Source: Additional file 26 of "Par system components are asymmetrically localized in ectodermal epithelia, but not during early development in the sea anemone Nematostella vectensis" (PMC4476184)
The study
The authors map where the cell polarity proteins aPKC, Par-6, Par-3, Lgl and Par-1 are found in Nematostella eggs and embryos, using antibodies on fixed embryos and fluorescently tagged proteins in live ones.

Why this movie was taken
There was no specific antibody against Par-3, so it was followed live with a tag. Embryos were injected after fertilization with mRNAs for three proteins: NvPar-3::mVenus (green), NvLgl::mCherry (red) and Lifeact::mTurquoise2 (cyan-grey; binds filamentous actin, used to show cell outlines). The colour assignment is inferred from the fluorophores and the frames. The movie is a single-panel confocal time series of a region of one gastrula-stage embryo (gastrulae were imaged at 24 to 30 h after fertilization), taken with a 100× oil objective. It has 5 frames; the interval is not stated. Scale bar 10 µm. White arrowheads were added by the authors.

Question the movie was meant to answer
Where inside individual gastrula cells are tagged Par-3 and tagged Lgl found, and does this change over time?

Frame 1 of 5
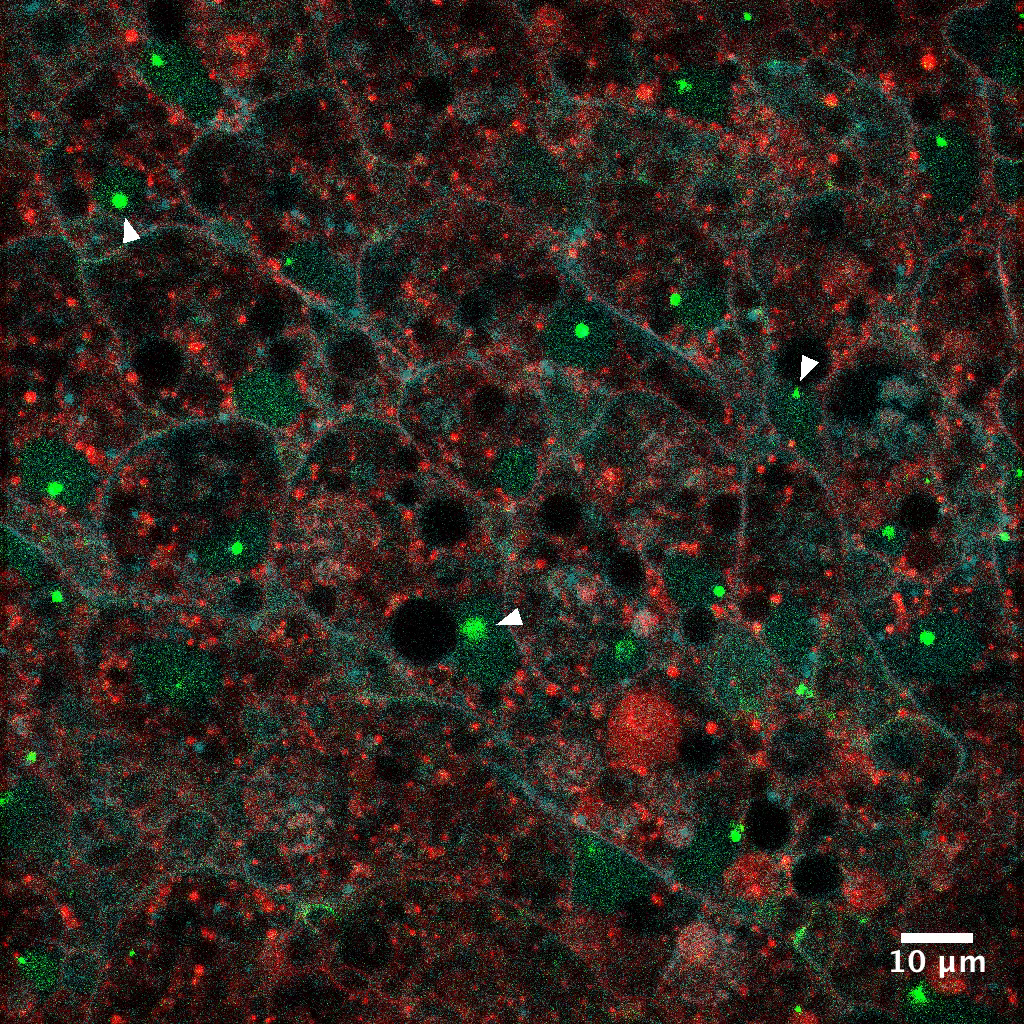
These are gastrula-stage *Nematostella* cells packed with dark, round inclusions, probably yolk or lipid, and outlined by cortical F-actin that Lifeact shows as thin borders. In many bilaterian epithelia, Par-3 scaffolds aPKC and Par-6 at the apical cortex and junctions, while Lgl holds the basolateral cortex. aPKC phosphorylation displaces Lgl from the apical side, and the opposition keeps the two domains apart. With no specific Par-3 antibody available, tagged protein made from injected mRNA tests whether Par-3 takes up such a position here, and whether it stays there.

At this moment most Par-3 is not at the cortex. It fills oval compartments roughly 10 µm long, about one per cell, which are most likely nuclei, and many of these hold one intense focus within them or at their edge. The arrowheads pick out foci in different forms: a compact sphere, a tiny spot and a larger, looser cluster. They could be nuclear bodies, perinuclear or centrosomal assemblies, or aggregates of overexpressed protein. Only a few short stretches of Par-3 lie near cell borders. Lgl sits in many cytoplasmic puncta and a few large round bodies, perhaps yolk or degradative compartments, and is largely absent from the Par-3 compartments. Lgl also follows the actin-marked borders as a thin line, nearly twice as bright as the nearby cytoplasm, where Par-3 shows no general enrichment. The cortex here therefore carries Lgl but little Par-3. The plane may simply lie below the apical junctions: in another gastrula of this study expressing the same tagged proteins, Par-3 outlines cells near the surface and Lgl lines the deeper borders.

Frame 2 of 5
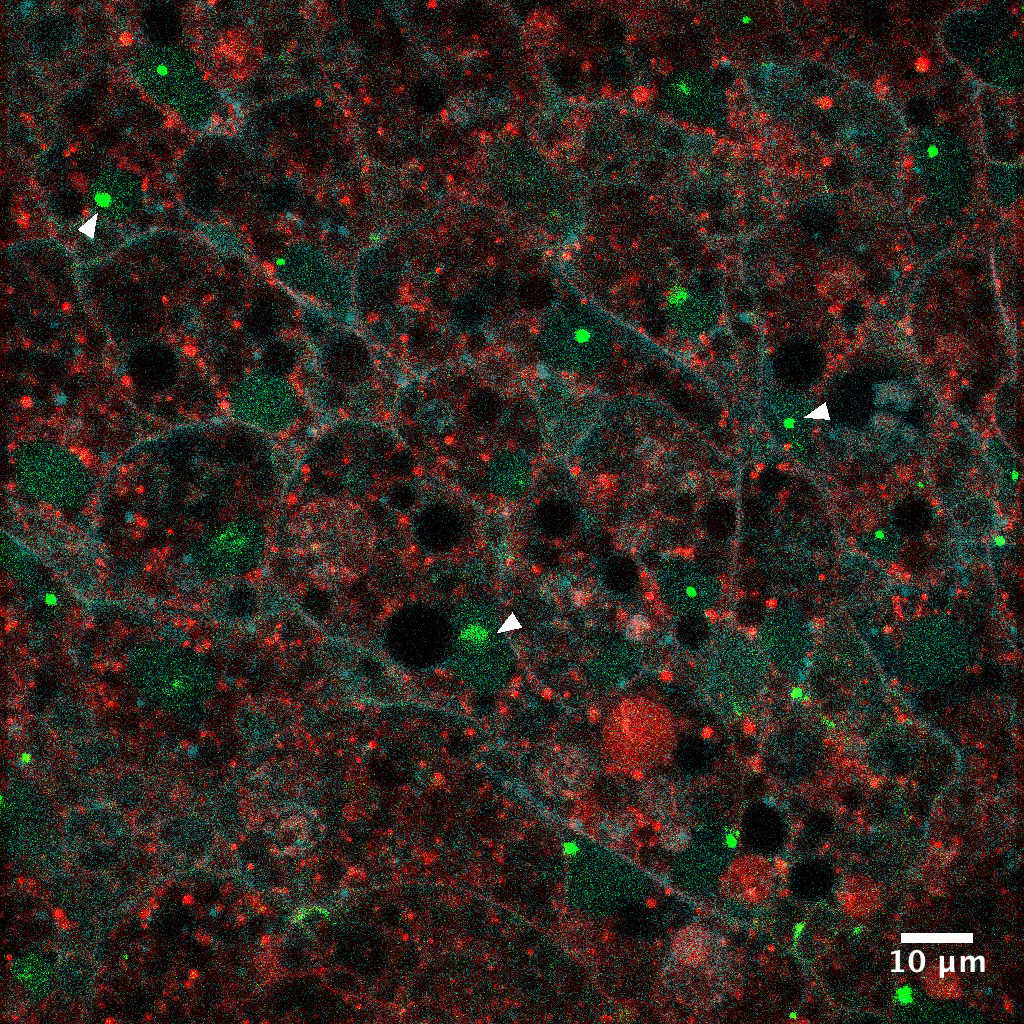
Many Par-3 foci are mobile and change form, while the cells and the larger compartments that hold them keep their arrangement. Relative to the tissue, which slides together by about 1 µm, the focus in the upper-left arrowed cell shifts about 1.5 µm to the edge of its probable nucleus. The right-hand arrowed focus goes from a tiny spot at one end to a brighter, compact sphere about 3.5 µm away. A third, unarrowed focus moves about 3 µm inward from the rim of its compartment. Elsewhere, compact foci give way to looser clusters, two bright ones disappear although their compartments remain, and a bright one appears at the edge of another. The lower arrowed cluster stays loose.

This argues against fixed, inert aggregates for these foci, although a few outside the compartments, including one beside a border at far left, hold their place to within about 0.3 µm. Par-3 may be assembling and dispersing within mobile bodies. The plane itself keeps its depth, since most dark inclusions keep their width, but a single focus leaving the thin optical section could still look like loss. Lgl keeps its puncta, large bodies and thin border line, and Par-3 builds no new cortical domain, so the foci change without any visible shift in polarity.

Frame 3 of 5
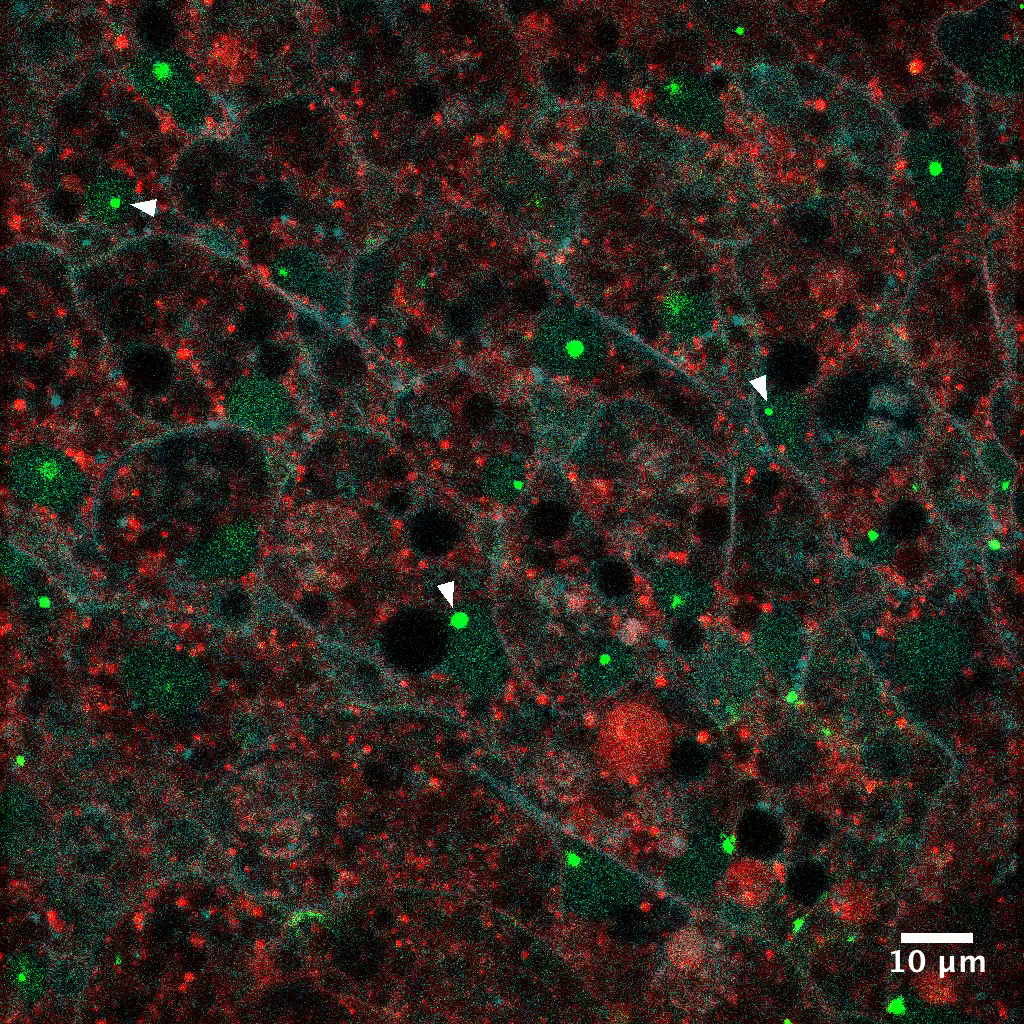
Par-3 now gathers into compact bodies in some cells while spreading out in others. In the lower arrowed cell, the loose cluster, about 3.5 µm long, is replaced by a bright sphere roughly 2.4 µm across at the compartment's edge, beside a dark inclusion. Two nearby compartments that were diffuse each gain a focus, and one at far left gains a looser cluster. Meanwhile a compact focus becomes irregular, and another cluster fades into diffuse signal. The upper-left and right arrowed foci shrink and shift by 2–3 µm, the first inward, the second to its compartment's edge.

These opposite changes argue against a whole-field focus shift, and the anchored focus beside the far-left border keeps its size and brightness. A single sphere moving in depth could still look like a loose cluster. Reversible self-association is plausible, since Par-3 oligomerizes in other animals (PMC5583741). The few Par-3 stretches near cell borders persist, as do the Lgl puncta and the thin Lgl line along the borders, so cortical polarity still shows no matching change.

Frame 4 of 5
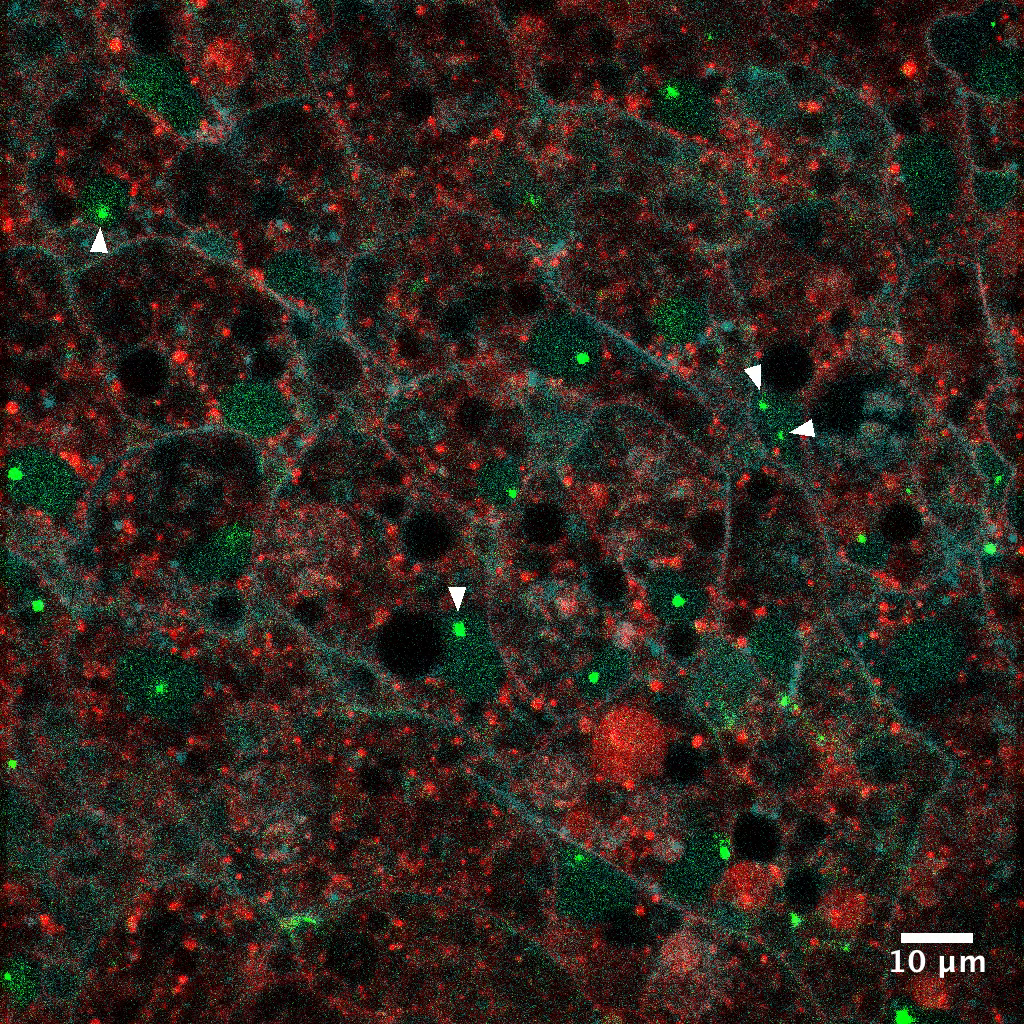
Par-3 bodies keep remodelling, and one compartment now holds two. In the right-hand arrowed cell, the single focus is joined by a second small one, about 5 µm away. The focus nearest the old position has moved only about 1.4 µm and is about as large and bright as before, so the second more probably assembled or drifted into the optical section than split off, though division is not excluded. A duplicated centrosome is another possibility, but nothing here shows the cell entering mitosis.

Elsewhere, three compartments lose a compact focus and keep their diffuse Par-3. It looks slightly stronger in two of them, as expected if the body dissolved into the surrounding pool, but the rise is too small to rule out the body leaving the plane. Assembly continues in parallel: the far-left cluster is replaced by a compact focus at its compartment's edge, and a nearly diffuse compartment gains a clear central one. The lower arrowed sphere shrinks and turns irregular, so compaction was not an end state.

Par-3 stretches near cell borders persist, and Lgl keeps both its puncta and its thin border line, so this turnover still involves no visible change in cortical polarity.

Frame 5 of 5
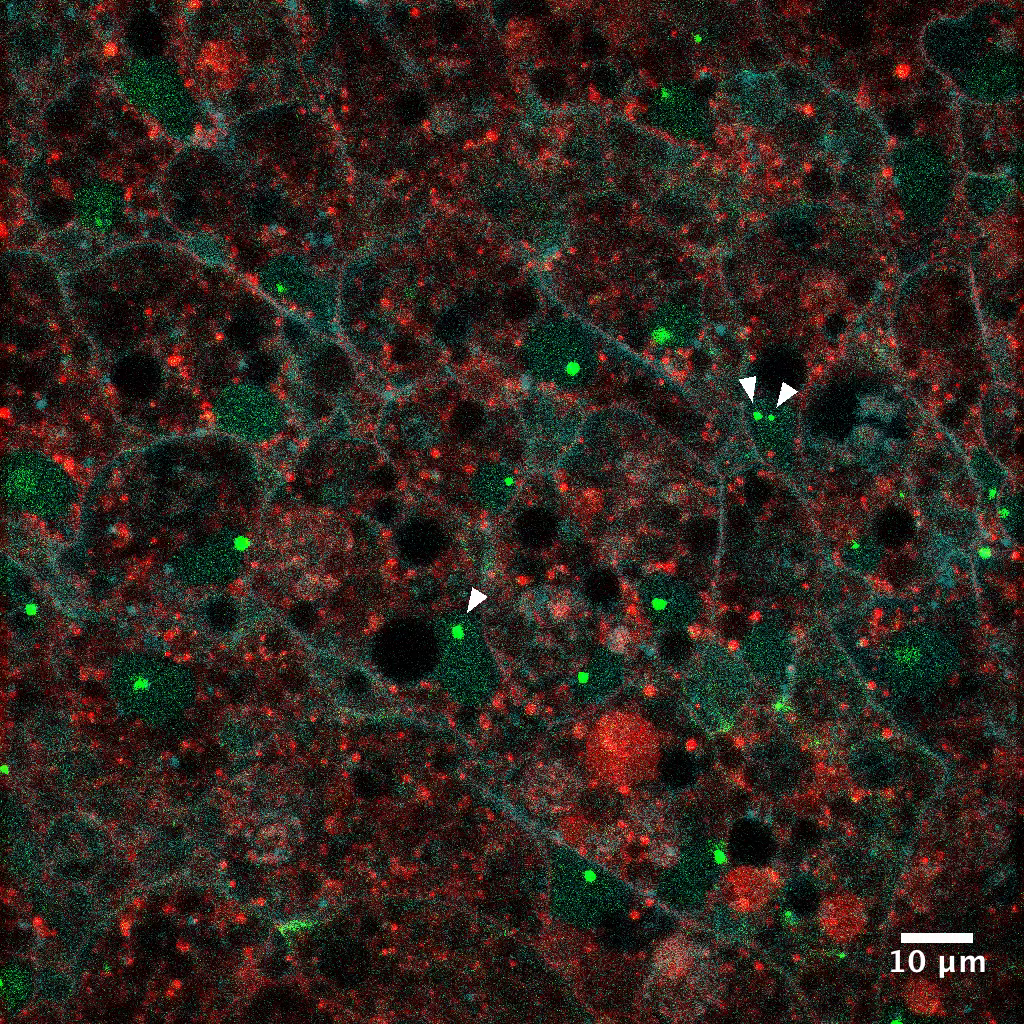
Par-3 bodies still form, loosen and fade, and the paired bodies have come closer together. In the right-hand arrowed cell the two foci, about 5 µm apart before, now lie about 2 µm apart, mainly because the second has moved about 3 µm toward the first. They may be about to coalesce, or they may simply be moving independently. Either way, this weakens the duplicated-centrosome idea, since centrosomes preparing for mitosis would normally separate.

The upper-left focus, no longer arrowed, fades to a faint trace while its compartment keeps diffuse Par-3, and the far-left compact focus gives way to a broad, loose patch. Several compartments that had no compact focus gain foci or looser clusters, including one bright sphere. The lower arrowed body stays in place and stays about 2 µm across. Movement through the optical section could still explain some of these changes, and the diffuse pool does not change consistently enough to show that it supplies the bodies.

Par-3 stretches near cell borders persist, as do the Lgl puncta and the thin Lgl line along the borders. Over this movie, tagged Par-3 is therefore dynamic inside cells while the cortex in this plane keeps Lgl and gains no Par-3 domain. Whether these cells hold Par-3 at an apical cortex above or below the plane cannot be seen here.

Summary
In this plane, gastrula cells hold tagged Par-3 mostly inside the cell, as a diffuse pool and compact bodies that move and remodel, while tagged Lgl lines the cortex thinly. Each pool fills an oval compartment about 10 µm long, probably the nucleus. The interval is not stated, so timing is by frame. In frames 1–2 the arrowed bodies move or change form. In frame 3 the loose cluster in the lower arrowed cell is replaced by a sphere, which is smaller and irregular in frame 4 and little changed in frame 5. In the right-hand arrowed cell, one focus (frames 1–3) is joined by a second (frame 4), and the two lie closer together in frame 5. The upper-left focus fades by frame 5. Neighbouring cells change in opposite directions and the plane keeps its depth, so each probably remodels its own Par-3. Lgl stays in cytoplasmic puncta, large round bodies and a thin line along the borders that Lifeact marks. Reversible self-association is plausible, but single bodies moving through the optical plane could mimic some of these changes.

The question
Partly answered. Tagged Par-3 lies mainly in the oval compartments, diffuse and as foci, with a few short stretches near cell borders. Tagged Lgl lies in cytoplasmic puncta, large bodies and along cell borders, and is largely absent from the Par-3 compartments. All five frames show this. Par-3's distribution within cells changes over time: frames 2–3 show movement and compaction, frame 4 shows a second focus beside the first, and frame 5 shows fading and new foci. Lgl's overall pattern does not change. The scarcity of cortical Par-3 applies to this plane only: in another gastrula of this study expressing the same tagged proteins, Par-3 outlines cells near the surface, Lgl lines the deeper borders, and Par-3 foci lie at depth. Without a nuclear marker, depth information or a stated interval, the movie cannot identify the compartment, prove assembly or give rates. Nor does it show whether untagged proteins behave this way.

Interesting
1. One far-left compartment goes from a compact focus (frame 1) to diffuse (2), a cluster (3), a compact focus (4) and a broad patch (5). Par-3 may form reversible condensates; in mammalian cells an open form of Par3 forms fusing, exchanging droplets with Par6 (PMC7211019). Confidence is low to moderate, because a body could leave the plane and the diffuse pool shows no consistent opposite change. Fast z-stacks with FRAP, at several mRNA doses, would test this and expose overexpression effects.

2. A few compact Par-3 foci outside the diffuse compartments, including one beside a border at far left, persist in all five frames, and the steadiest move no more than about 0.3 µm per frame. Foci inside compartments often vanish, and several that persist wander by 1–3 µm per frame. The fixed ones could be anchored at junctions or centrosomes, or be inert aggregates. Confidence is moderate that two classes exist, low on what they are. Junction and centrosome co-markers, with FRAP of both classes, would separate these.

3. The Par-3 compartments exclude Lgl but carry diffuse Lifeact-channel signal at about the level of the surrounding cytoplasm. In *Nematostella* cleavage embryos this Lifeact probe enters the nucleoplasm, and so does untargeted mVenus (PMC4264334). This fits nuclear identity, but it also means the diffuse Par-3 signal could be partly freed tag, and spectral bleed-through is not excluded. Confidence is moderate for nuclei, low for nuclear Par-3. A histone marker, an mVenus-only injection and a blot for free tag would test this.

